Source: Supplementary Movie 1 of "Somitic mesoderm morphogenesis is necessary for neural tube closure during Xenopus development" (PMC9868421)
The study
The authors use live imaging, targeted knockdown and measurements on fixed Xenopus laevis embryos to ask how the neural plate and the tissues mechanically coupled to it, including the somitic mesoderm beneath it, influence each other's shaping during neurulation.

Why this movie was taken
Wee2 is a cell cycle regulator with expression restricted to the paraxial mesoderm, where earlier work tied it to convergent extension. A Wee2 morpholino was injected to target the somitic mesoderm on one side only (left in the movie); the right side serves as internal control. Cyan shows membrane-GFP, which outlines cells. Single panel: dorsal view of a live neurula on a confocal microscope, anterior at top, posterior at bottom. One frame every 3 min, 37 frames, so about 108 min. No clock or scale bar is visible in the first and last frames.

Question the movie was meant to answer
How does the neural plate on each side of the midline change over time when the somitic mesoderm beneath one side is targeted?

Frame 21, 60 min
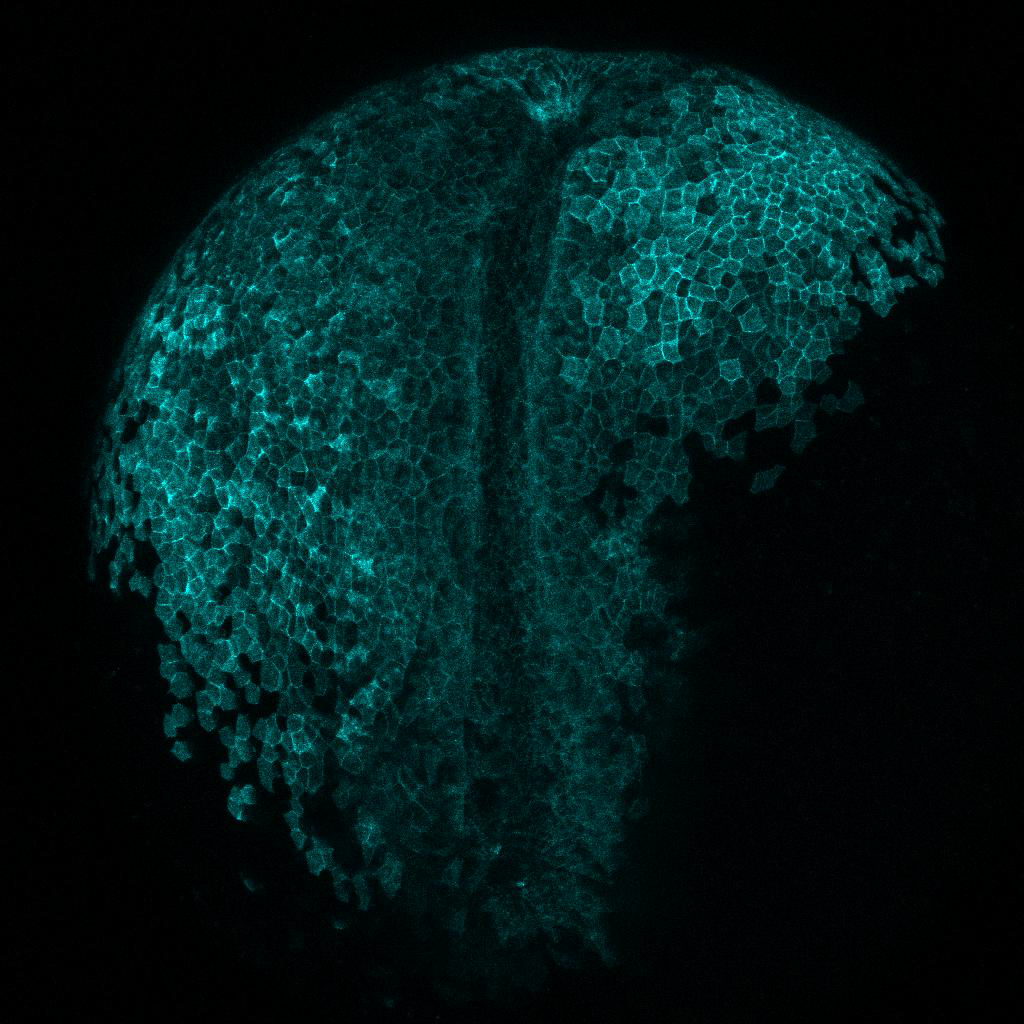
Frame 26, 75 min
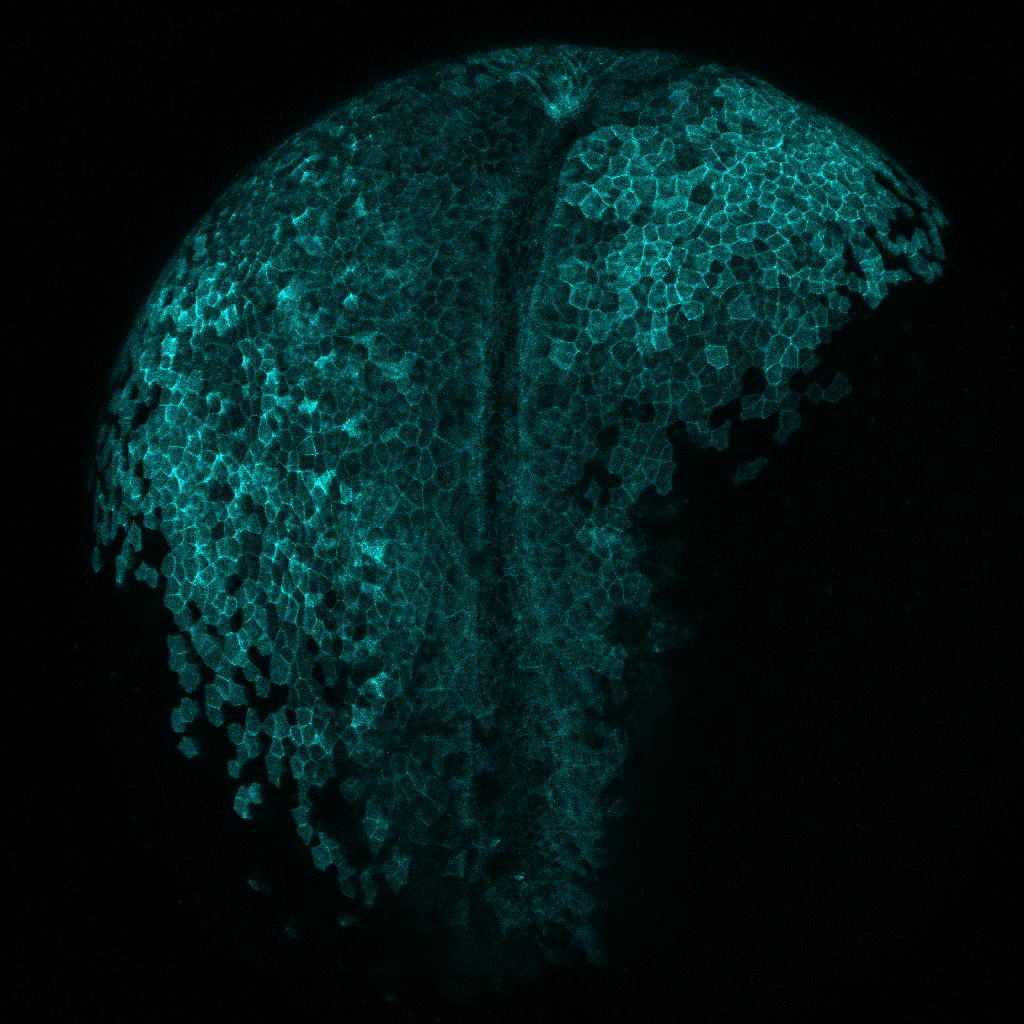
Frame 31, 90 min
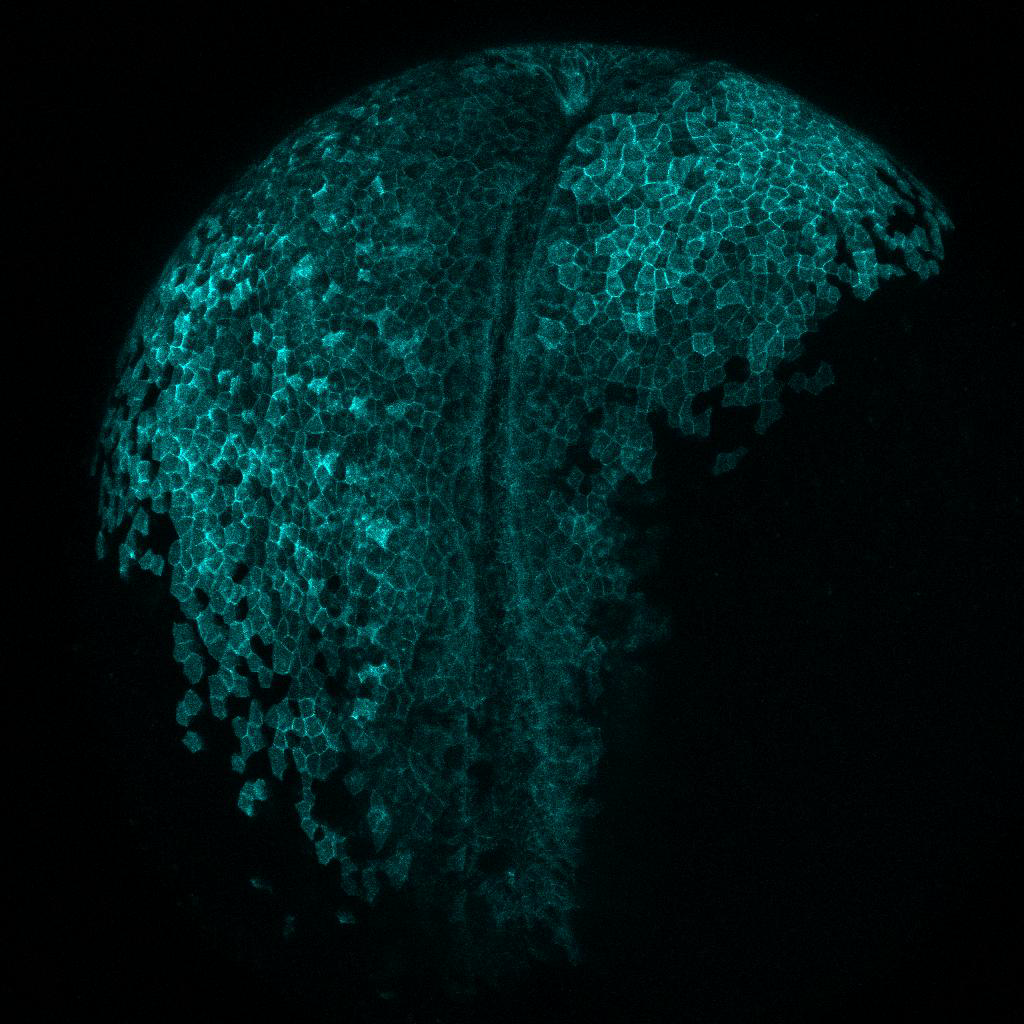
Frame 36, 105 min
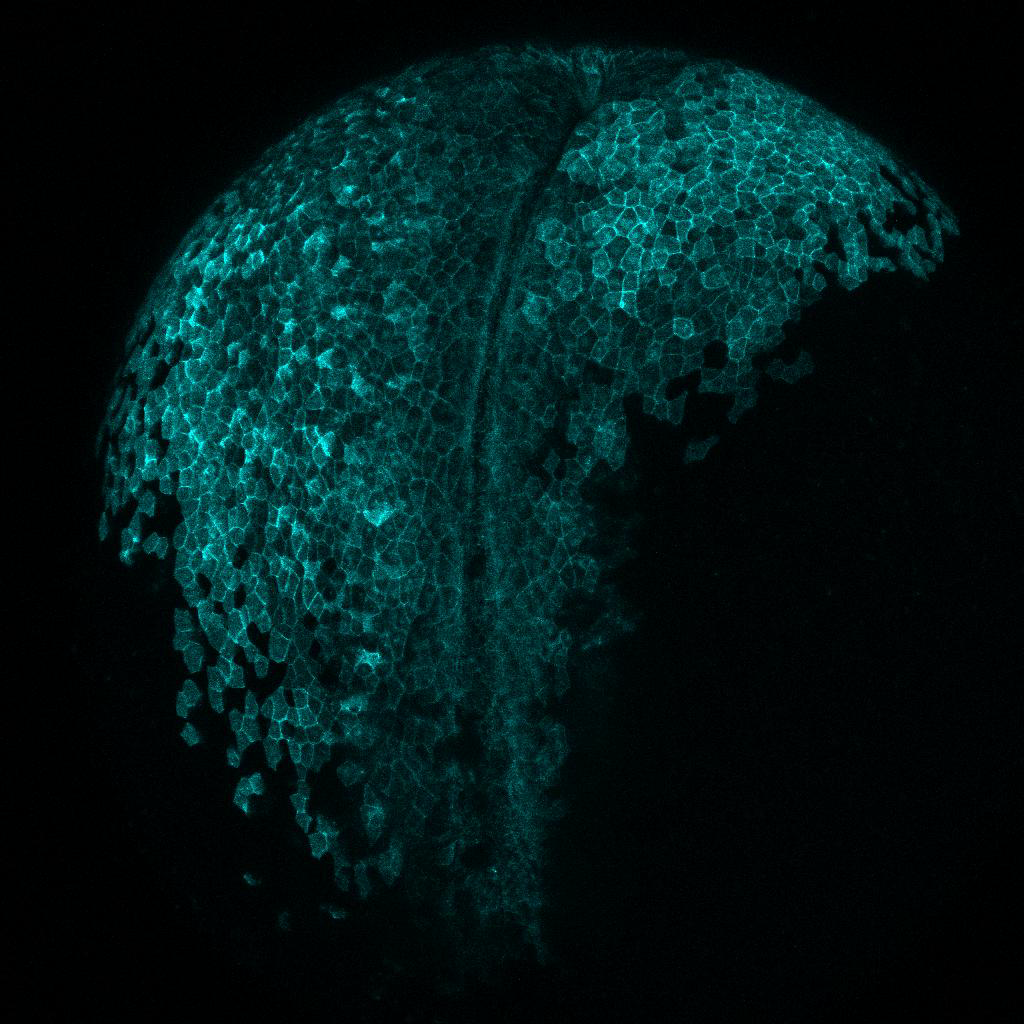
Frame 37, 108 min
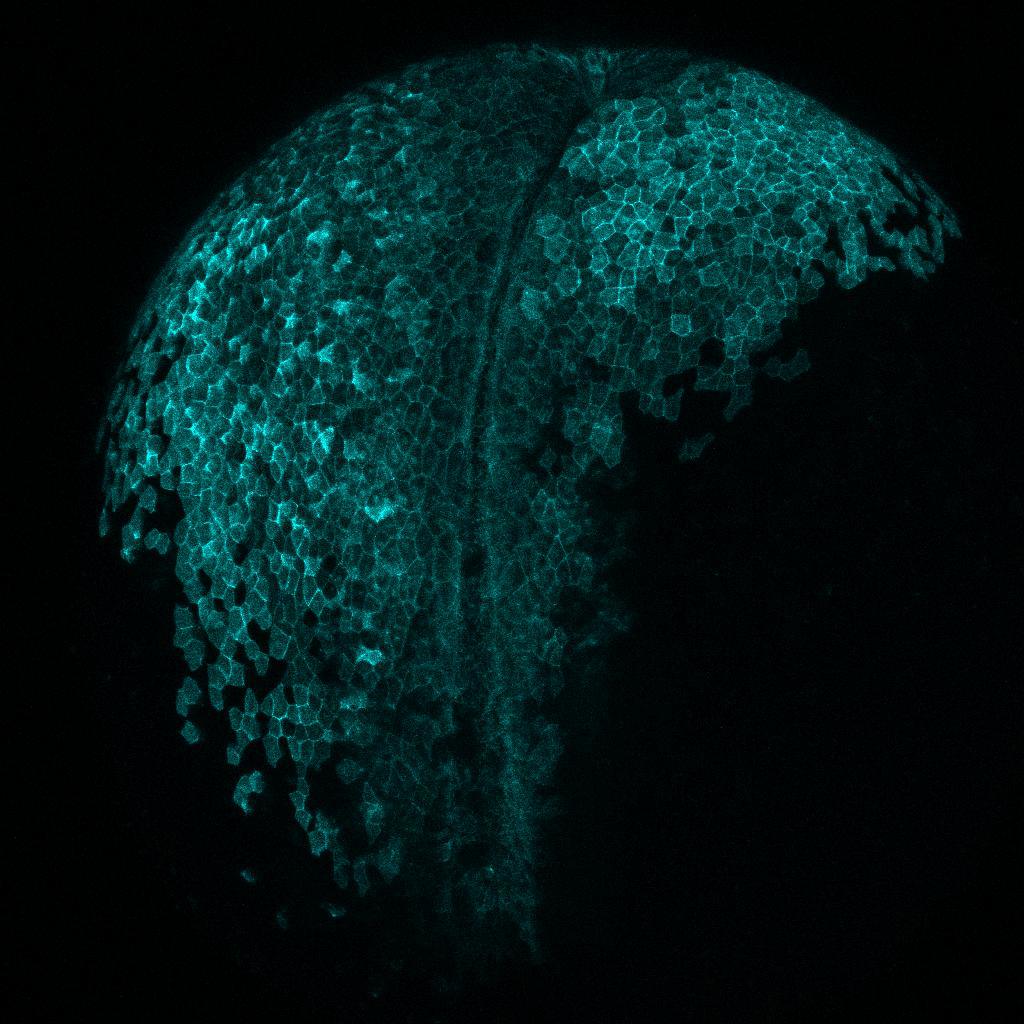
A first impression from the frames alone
The closing seam bends: the trunk slides toward the morphant side while the anterior ridge moves toward the control side. Seen: the trough starts nearly straight. From about 48-60 min the trunk groove and posterior plate shift toward the morphant flank, while the anterior ridge and front of the seam move the other way, leaving a slanted, bowed slit. Established: notochord and paraxial mesoderm converge and extend on both sides beneath the plate. Inference: poor extension on the targeted side alone would more simply shorten that side and bend the axis the other way, so unequal mediolateral pull, a stiffer morphant flank, or twisting may be involved. An effect on midline position rather than on closure rate could be the real readout of one-sided mesoderm targeting. Slow rotation of the whole embryo remains a strong alternative.

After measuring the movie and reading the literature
Tilting neural seam is mostly whole-embryo turning
In the one embryo filmed, the closing neural groove tilts with its rear toward the treated side and its front away, but about four fifths of the left-right imbalance fits a slow turn of the whole embryo; a smaller leftover bow remains unexplained and no untreated film exists to test it.

Limits first: one embryo, one projection, no control or right-injected whole-embryo movie. Whether the tilt follows the injected side, and what causes it, is untested.

The first reader saw the groove of a one-sided Wee2 morphant tilt, trunk toward the morphant flank and front toward the control side. That motion is real. Anterior-ridge tissue moves from x 519 to 600 px, while trunk and posterior tissue, after a small early rightward drift, move left to 485 and 475 px. The seam leans 0.8 deg at 36 min and 6.3 deg at 108 min.

Most of it is consistent with the embryo turning. A sideways pull on the midline should shift it without moving one flank further forward than the other; a turn does both, and the test separates the two on synthetic flow. In the movie the left flank moves further forward in 19 of 19 rows, equal to 5.1 deg of turning. Rotation plus roll accounts for 82% of the left-right imbalance (71-94% by interval). The outline is static, as for an embryo turning in place. The paper's Movie 2 is this same embryo in a stabilised crop: in 7 of 7 frames it fits Movie 1 to sub-pixel residual by a transform that turns up to 3.9 deg and shifts about 64 px each way. Undoing it leaves 2.4 deg of lean.

Not everything fits. Tilt exceeds turning by 2.5 deg, local turning varies from 2.0 to 6.9 deg along the axis, and a C-shaped remainder stays after rigid correction, 27 px right at the front and 12 px left in mid-trunk. The traced seam shows no growing bow, so the two measures disagree. The remainder may be real bowing or the non-spherical front of the embryo. Unequal forward extension of the flanks could also mimic turning.

The frame matters for flank speeds. In Movie 1 the morphant-side boundary moves +71 px and the control side -126 px (+69 and -55 by 60 min); in the Movie 2 frame +4 and -191 (14 patches per side). The midline drawn in Fig 3C stays near x 535 in my reading, while tissue there moves about 15 px left by 60 min. The paper's conclusion also rests on 32 fixed embryos and on hinge and cell-area data, which this does not touch. Leaning slits occur in 2 of 2 control embryos shown in Fig 7.

Conclusion: a real tilt, mainly embryo turning (about 0.7); a mesoderm-driven bend is not supported but a small residual is not excluded.

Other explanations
(a) One-sided pull or stiffer morphant flank: about 0.15, as cause of the residual bow rather than of the main tilt. For: residual C-shape in the stated direction (+27/-12 px) and 2.5 deg excess tilt. Against: a pull alone predicts no AP shear, yet it is present in 19 of 19 rows; imbalance reverses sign along the axis and in time. Untested: mechanism.
(b) Unequal AP extension of the two flanks (left tissue goes further anteriorly): about 0.10. Mimics part of the rotation signal; Movie 1 alone cannot exclude it. It would run against simple failure of extension on the left, since the morphant side moves further forward.
(c) Twist about the long axis: about 0.05. Roll cannot be separated region by region from traction here; not excluded as a contributor.
(d) Stage drift: excluded as sole cause; outline static.

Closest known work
PMC9868421 (source, opened): same embryo; wider plate and slower folds on the morphant side; seam tilt not described. PMC9340557 (opened, passages): nearest for the normal flow; anterior plate moves anteriorly and ventrally without midline-directed movement, posterior plate converges; one-sided surface-ectoderm knockdown widens that side. PMC11457508 (opened, passages): nearest for the mechanism; one-sided mesoderm stiffening delays closure on the injected side (17/19 and 10/13 embryos). Neither mentions seam tilt in the passages read. PMC8481280 (search abstract only): strain-map symmetry in zebrafish. Left as new: only a small residual bow in one embryo, and the frame-dependence of Movie 2.

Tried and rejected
First seam trace jumped into unlabelled tissue at fr 37 and its backtracking was discarded; retraced around priors set by eye, so the seam is semi-manual, not used before fr 13. Gradient outline fit failed; replaced by low-light threshold. Coarse Movie 2 matching (19) replaced by local similarity fit (23). Distances to the seam (23) were mixed by AP level and depend on the unknown material midline; not used against the morphant effect. My first claim of no intrinsic bend was dropped after a check.

